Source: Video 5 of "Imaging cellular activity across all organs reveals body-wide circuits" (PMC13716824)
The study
The authors build a method (WHOLISTIC) to record calcium in nearly all cells of living, transparent larval zebrafish, using a calcium sensor expressed throughout the body, fast confocal microscopy and computational analysis.

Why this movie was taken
It is part of a screen for cellular responses to an external stimulus, here cold. The fish is a 7-day-old Tg(ubi:tTA;TRE:GCaMP7f) larva, in which almost all cells express GCaMP7f (brighter when calcium rises; shown in a purple-to-orange-yellow intensity scale). Dorsal view, spinning-disk confocal, 40x 1.15 NA water-immersion objective, raw data. According to the methods, 350 µl of water cooled to 10 °C was added to the dish by hand after 5 min of baseline, with fish anaesthetised in tricaine to rule out neural influence or motion. The movie opens with a title card; then there is one image panel, with an inset at top left locating the field on the body and a stimulus box at top right. A white outline is labelled cartilage chondrocytes. Sped up about 50x; no clock printed, frame interval not stated. Scale bar 50 µm.

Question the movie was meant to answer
Does calcium change in any cells in the field around cold water delivery, and if so, where and when?

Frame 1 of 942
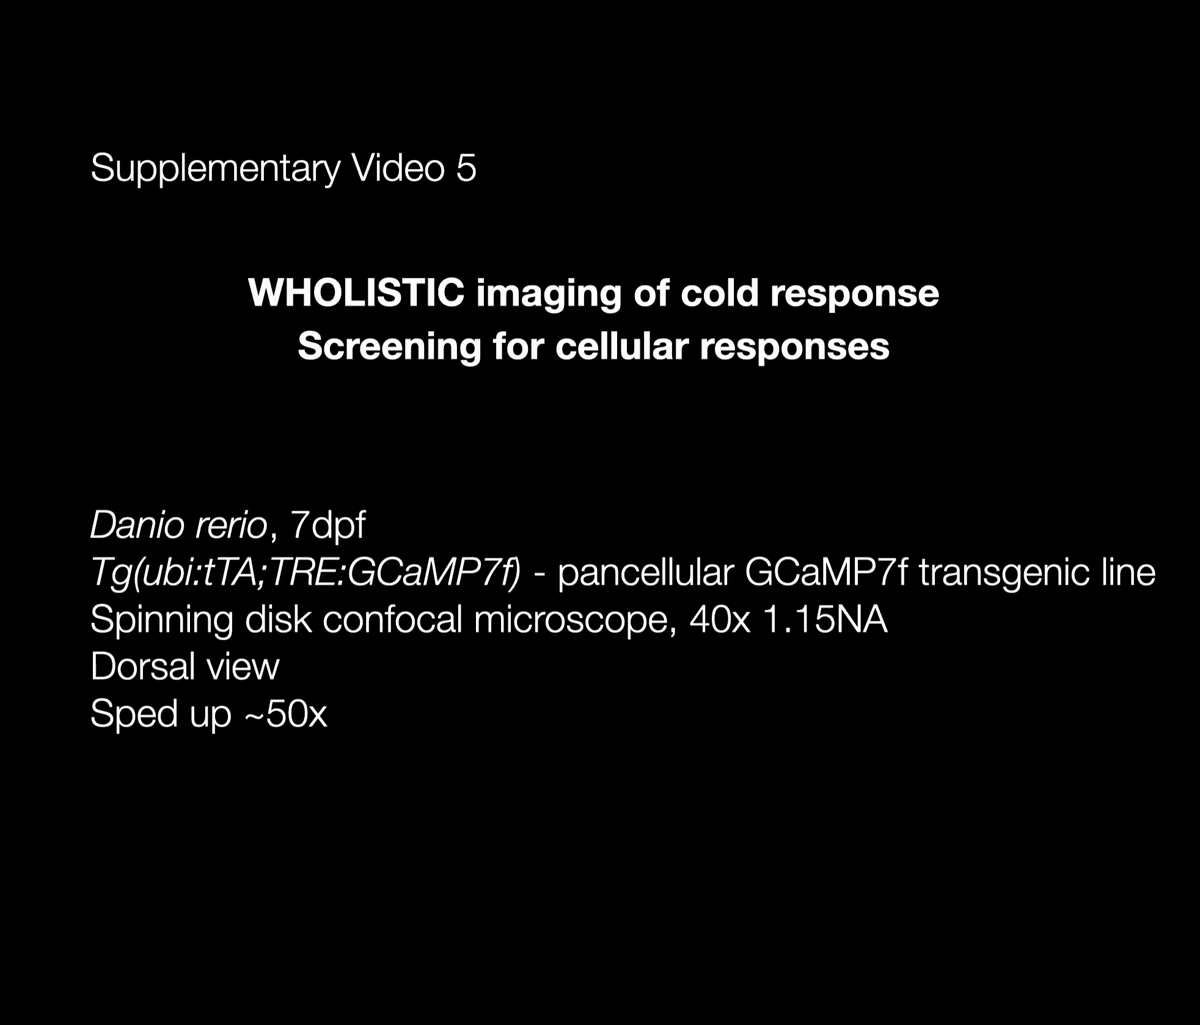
The system is the living tissue of a 7-day-old zebrafish larva, in which almost every cell type carries GCaMP7f, so that skin, muscle, cartilage, neurons and vessels can in principle all report calcium together. Resting cells hold cytosolic calcium near 100 nM by pumping it out of the cell or into the endoplasmic reticulum. Opening of plasma-membrane channels or release from the reticulum raises it within seconds, and GCaMP7f brightens as it binds the ion. The cells singled out later are chondrocytes, which build and maintain the cartilage matrix. In other work they raise calcium under mechanical stimulation, in larval zebrafish too, with the channel TRPV4 implicated [PMC12021083]. Human osteoarthritic chondrocytes also express TRPM8 [PMC10298562], a cold-gated channel in sensory neurons; whether chondrocytes sense cold is the open point.

The larva is an ectotherm, so water cooled to 10 °C should chill its small body quickly, slowing pumps and enzymes and possibly gating thermosensitive channels. Tricaine blocks voltage-gated sodium channels, so a response under anaesthesia would more likely arise in the cells themselves or from local signals than from nerves. Cold can also alter GCaMP brightness directly, but that should affect most cells alike, whereas a response confined to one cell type would point to biology.

The frame is only the title card, so no cells are visible and their resting calcium is still unknown.

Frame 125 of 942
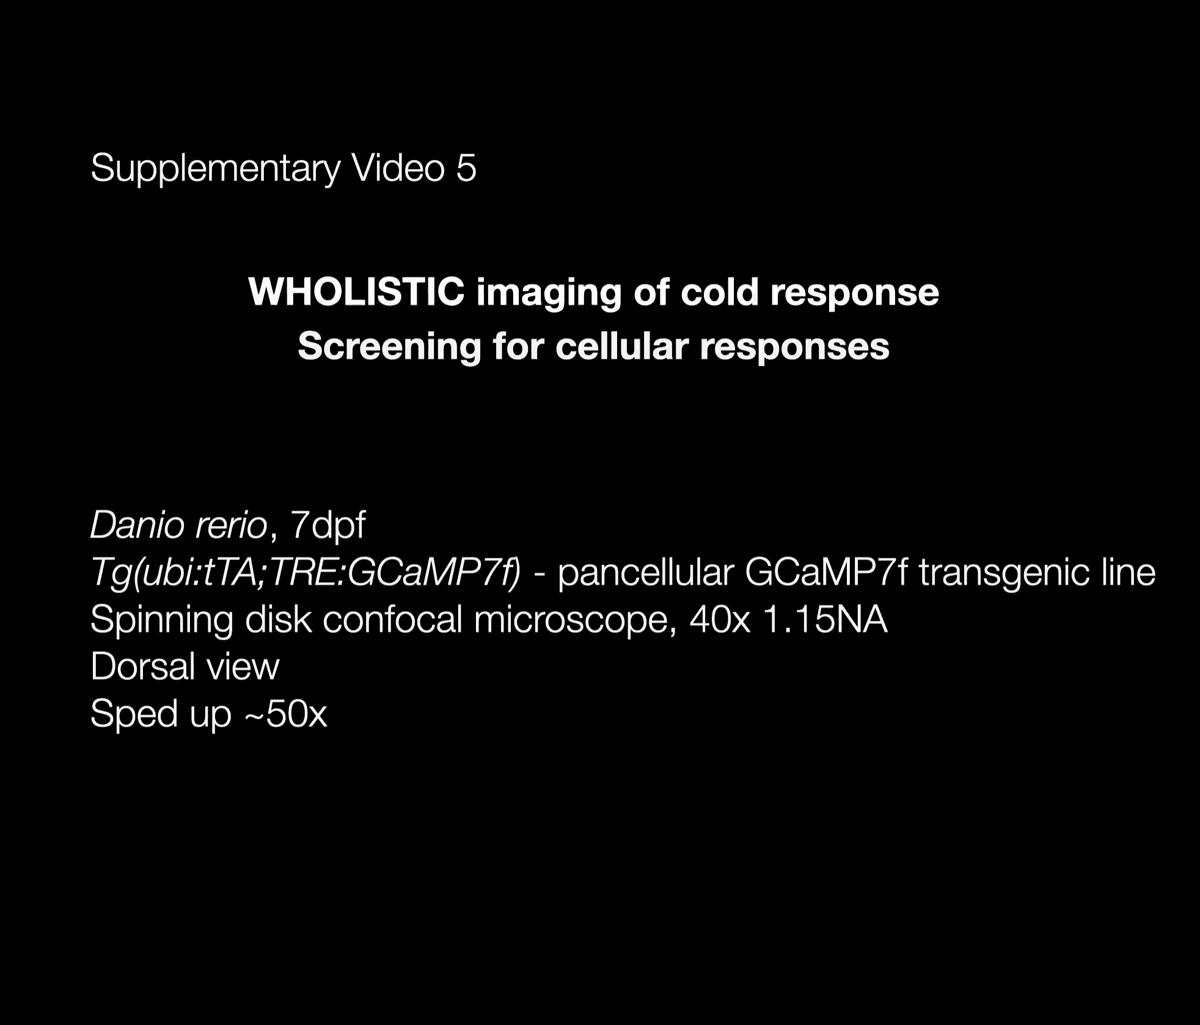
The larva's tissues are still out of view behind the title card, so this interval says nothing about their calcium, either at rest or in the cold. No cell has been seen to respond or to stay silent, and the chondrocytes' baseline remains unknown.

That baseline will matter once the tissue appears. GCaMP7f brightness depends on how much sensor a cell makes as well as on its calcium, so a steadily bright cell need not have high calcium; only a change within the same cell, timed to the cold water, would count as a response. Some cells may also fire spontaneous calcium transients before the stimulus, and these would have to be told apart from events that cooling evokes.

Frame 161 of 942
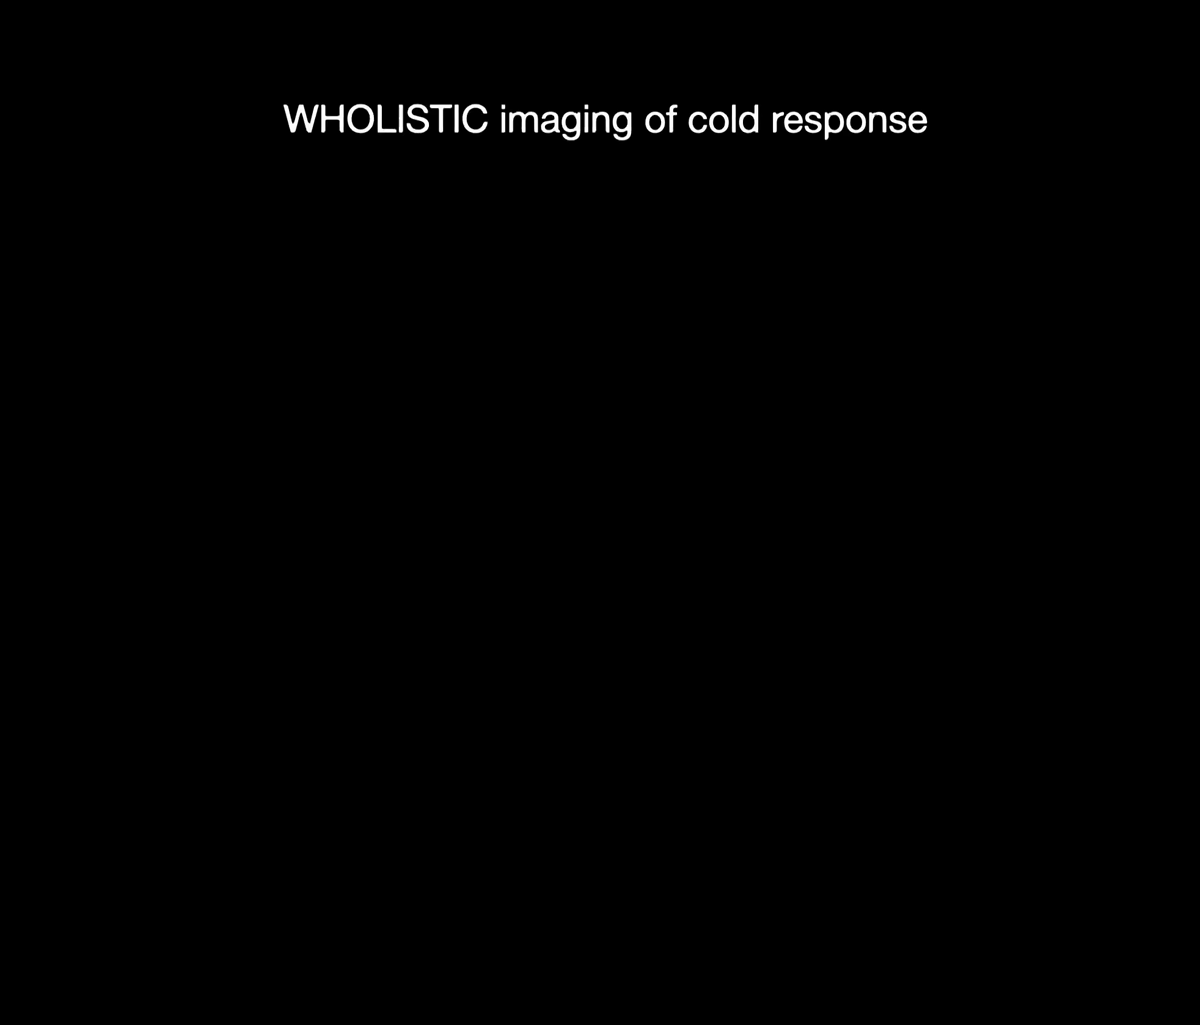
The larva's cells are still not in view: the title card is giving way to an empty field, and that darkness is a gap in the presentation, with no bearing on whether GCaMP7f is dim or calcium is low. Neither the chondrocytes nor any neighbouring tissue has yet shown a resting level or a response.

When tissue appears, timing and spread should help separate the possible mechanisms. Cold-gated channels within the chondrocytes would probably raise calcium in many of them as the chill arrives, whereas a signal relayed between cells should travel from one to the next. Slowed calcium pumps would more likely give a gradual rise across many cell types. Water added by hand also brings flow and pressure, so even a rise time-locked to delivery could be mechanical in origin, and this movie alone may not exclude that.

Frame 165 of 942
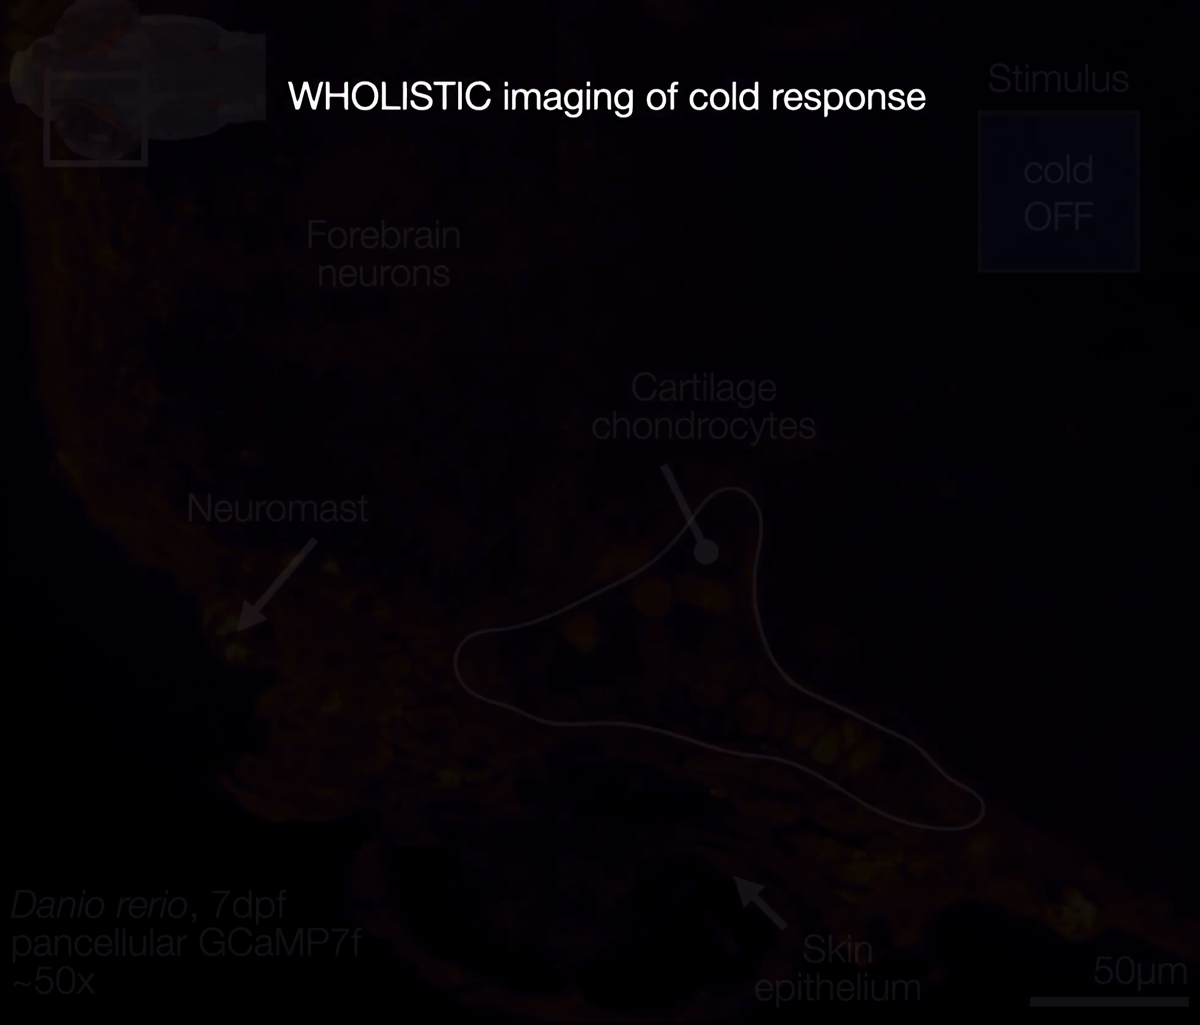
The larva's head tissue is now in view before any cooling, with the stimulus marked off, so this is the first look at resting cells. The outlined cartilage holds rounded chondrocytes separated in places by dark gaps, probably matrix they have secreted, which contains no sensor. They differ in GCaMP7f signal: a small cluster toward the tail-side arm is brightest, while others are faint. That could reflect different resting calcium, sensor expression or depth in the focal plane, and one frame cannot say which. The overall brightening is the movie fading in, not a calcium rise.

Forebrain neurons look dim, perhaps from low resting activity, weak expression or light lost in tissue. The neuromast at the body surface contains bright cells. Its hair cells normally sense water movement, so if they still transduce under tricaine, they could help reveal whether adding water also delivers a mechanical stimulus.

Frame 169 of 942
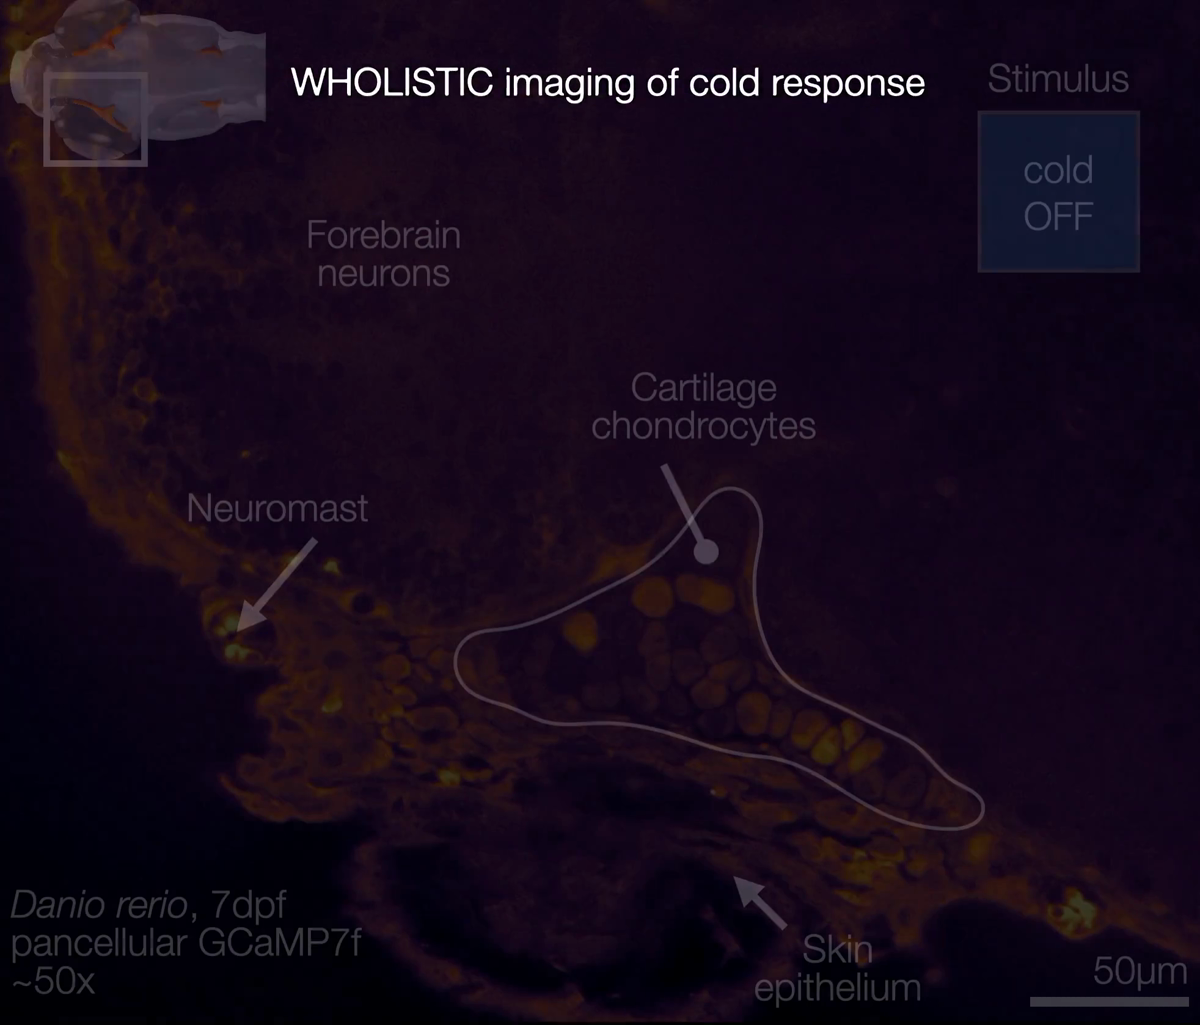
The chondrocytes are still at baseline with the cold off. The brightening across the whole field is the movie continuing to fade in, so it is not a calcium rise. The relative pattern holds: the same few chondrocytes stand out near the apex and in the tail-side arm, while their neighbours stay faint. This fits stable differences in sensor level, focus or resting calcium, but so short an interval cannot exclude slow calcium changes.

The tail-side arm now shows closely packed, rounded chondrocytes, some nearly in single file. In other larval cartilage, such stacks form as cells intercalate, and each cell becomes enclosed by matrix. Cartilage has no vessels of its own, but heat needs none: it should conduct across about 100 µm of tissue in roughly a tenth of a second. If responses later spread over many seconds, gradual cooling of the bath, differing cell thresholds or local signalling would be likelier causes than slow heat conduction through this cartilage.

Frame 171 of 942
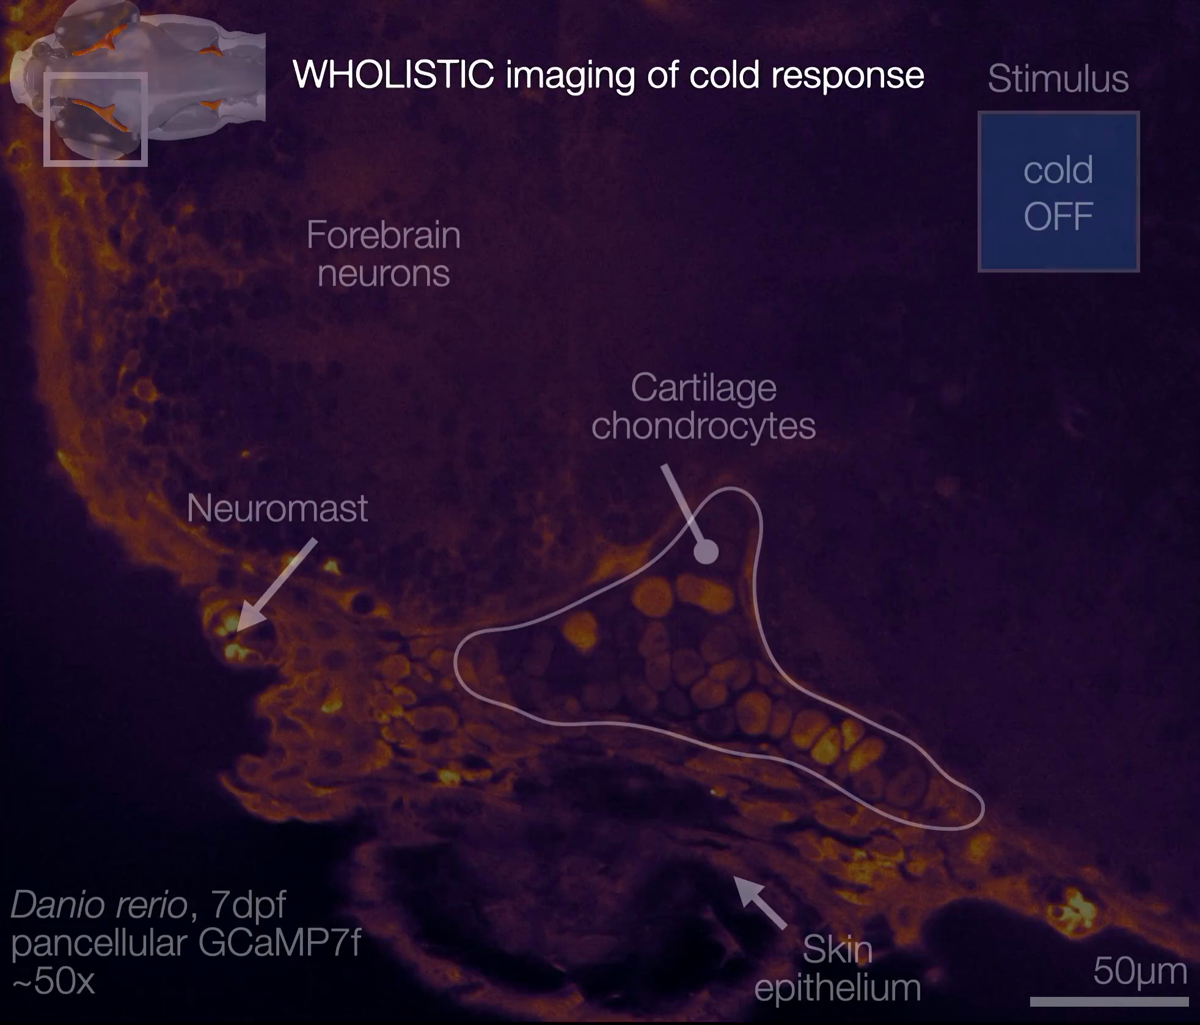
The tissue remains at rest with the cold off. Brightness rises together in every cell type because the movie is still fading in, so no calcium response can be read from it. The same chondrocytes stand out from their neighbours, and the two bright cell groups in the neuromast keep their places.

The clearer view shows many skin cells near the neuromast with a signal-bearing cytoplasm around a dark, rounded centre, probably the nucleus. GCaMP without a nuclear targeting signal is largely kept out of nuclei in other cells, so here it should report mainly cytosolic calcium. These surface cells should meet the cold water just before the chondrocytes. If the chondrocytes later brighten while this skin stays steady, a general effect of temperature on the sensor would be a poorer explanation than a chondrocyte response.

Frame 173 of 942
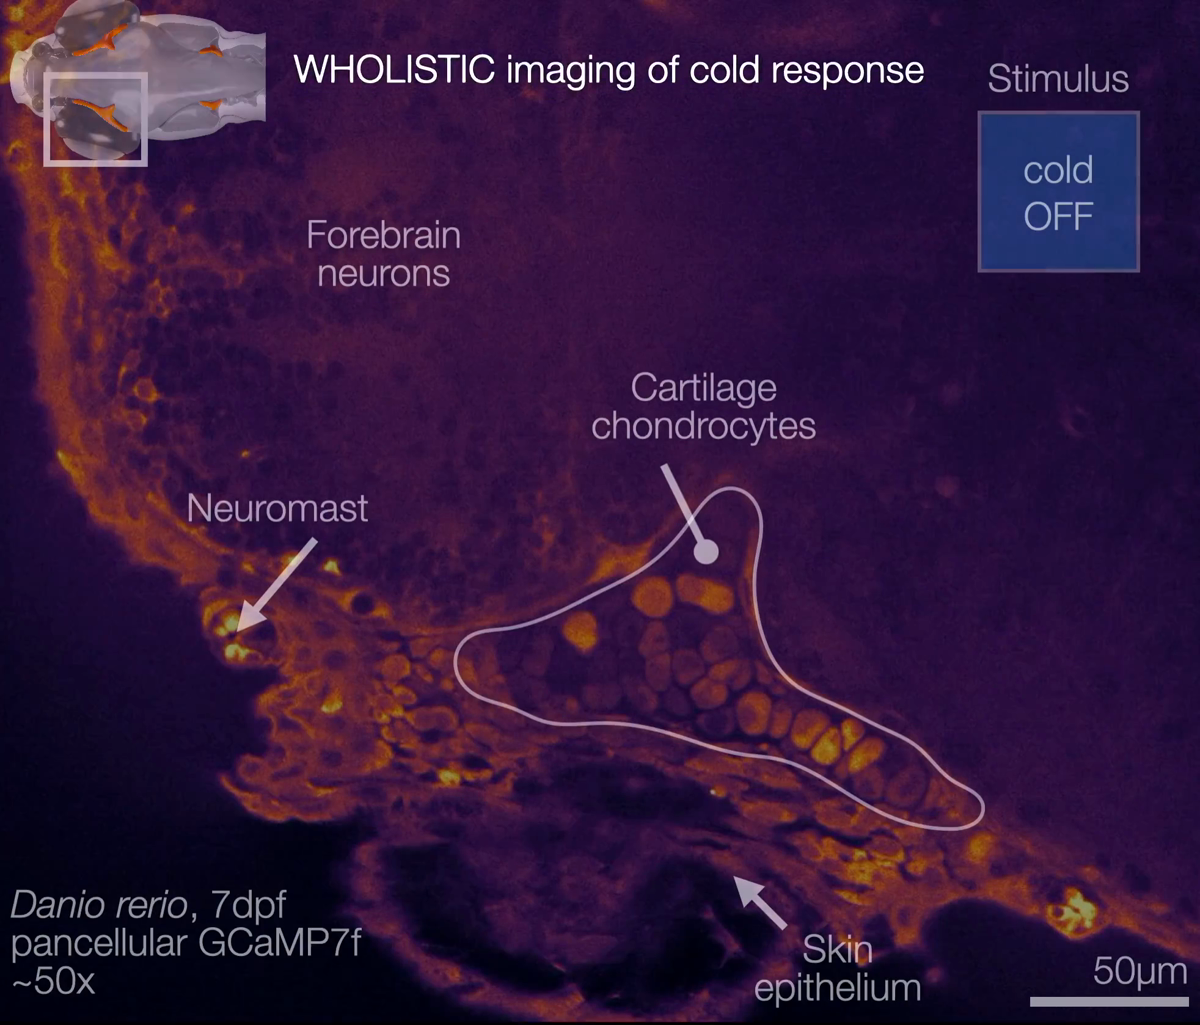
The tissue is still at rest with the cold off, and no cell type shows a calcium change of its own. Chondrocytes, skin and neuromast all gain brightness together as the movie finishes fading in, and the bright chondrocytes keep their rank over their faint neighbours.

The brightest chondrocytes, near the apex, look almost evenly filled with GCaMP7f signal, whereas nearby skin cells show a dark nucleus. Perhaps their nuclei lie outside this thin optical section, or some sensor enters them, so the cytosolic reading made for skin should not be assumed for every chondrocyte. A compact, bright cell cluster at the body surface beyond the tail-side arm resembles the labelled neuromast and may be a second one. If so, the two organs would give separate checks on whether adding water stirs hair cells as well as cooling the tissue.

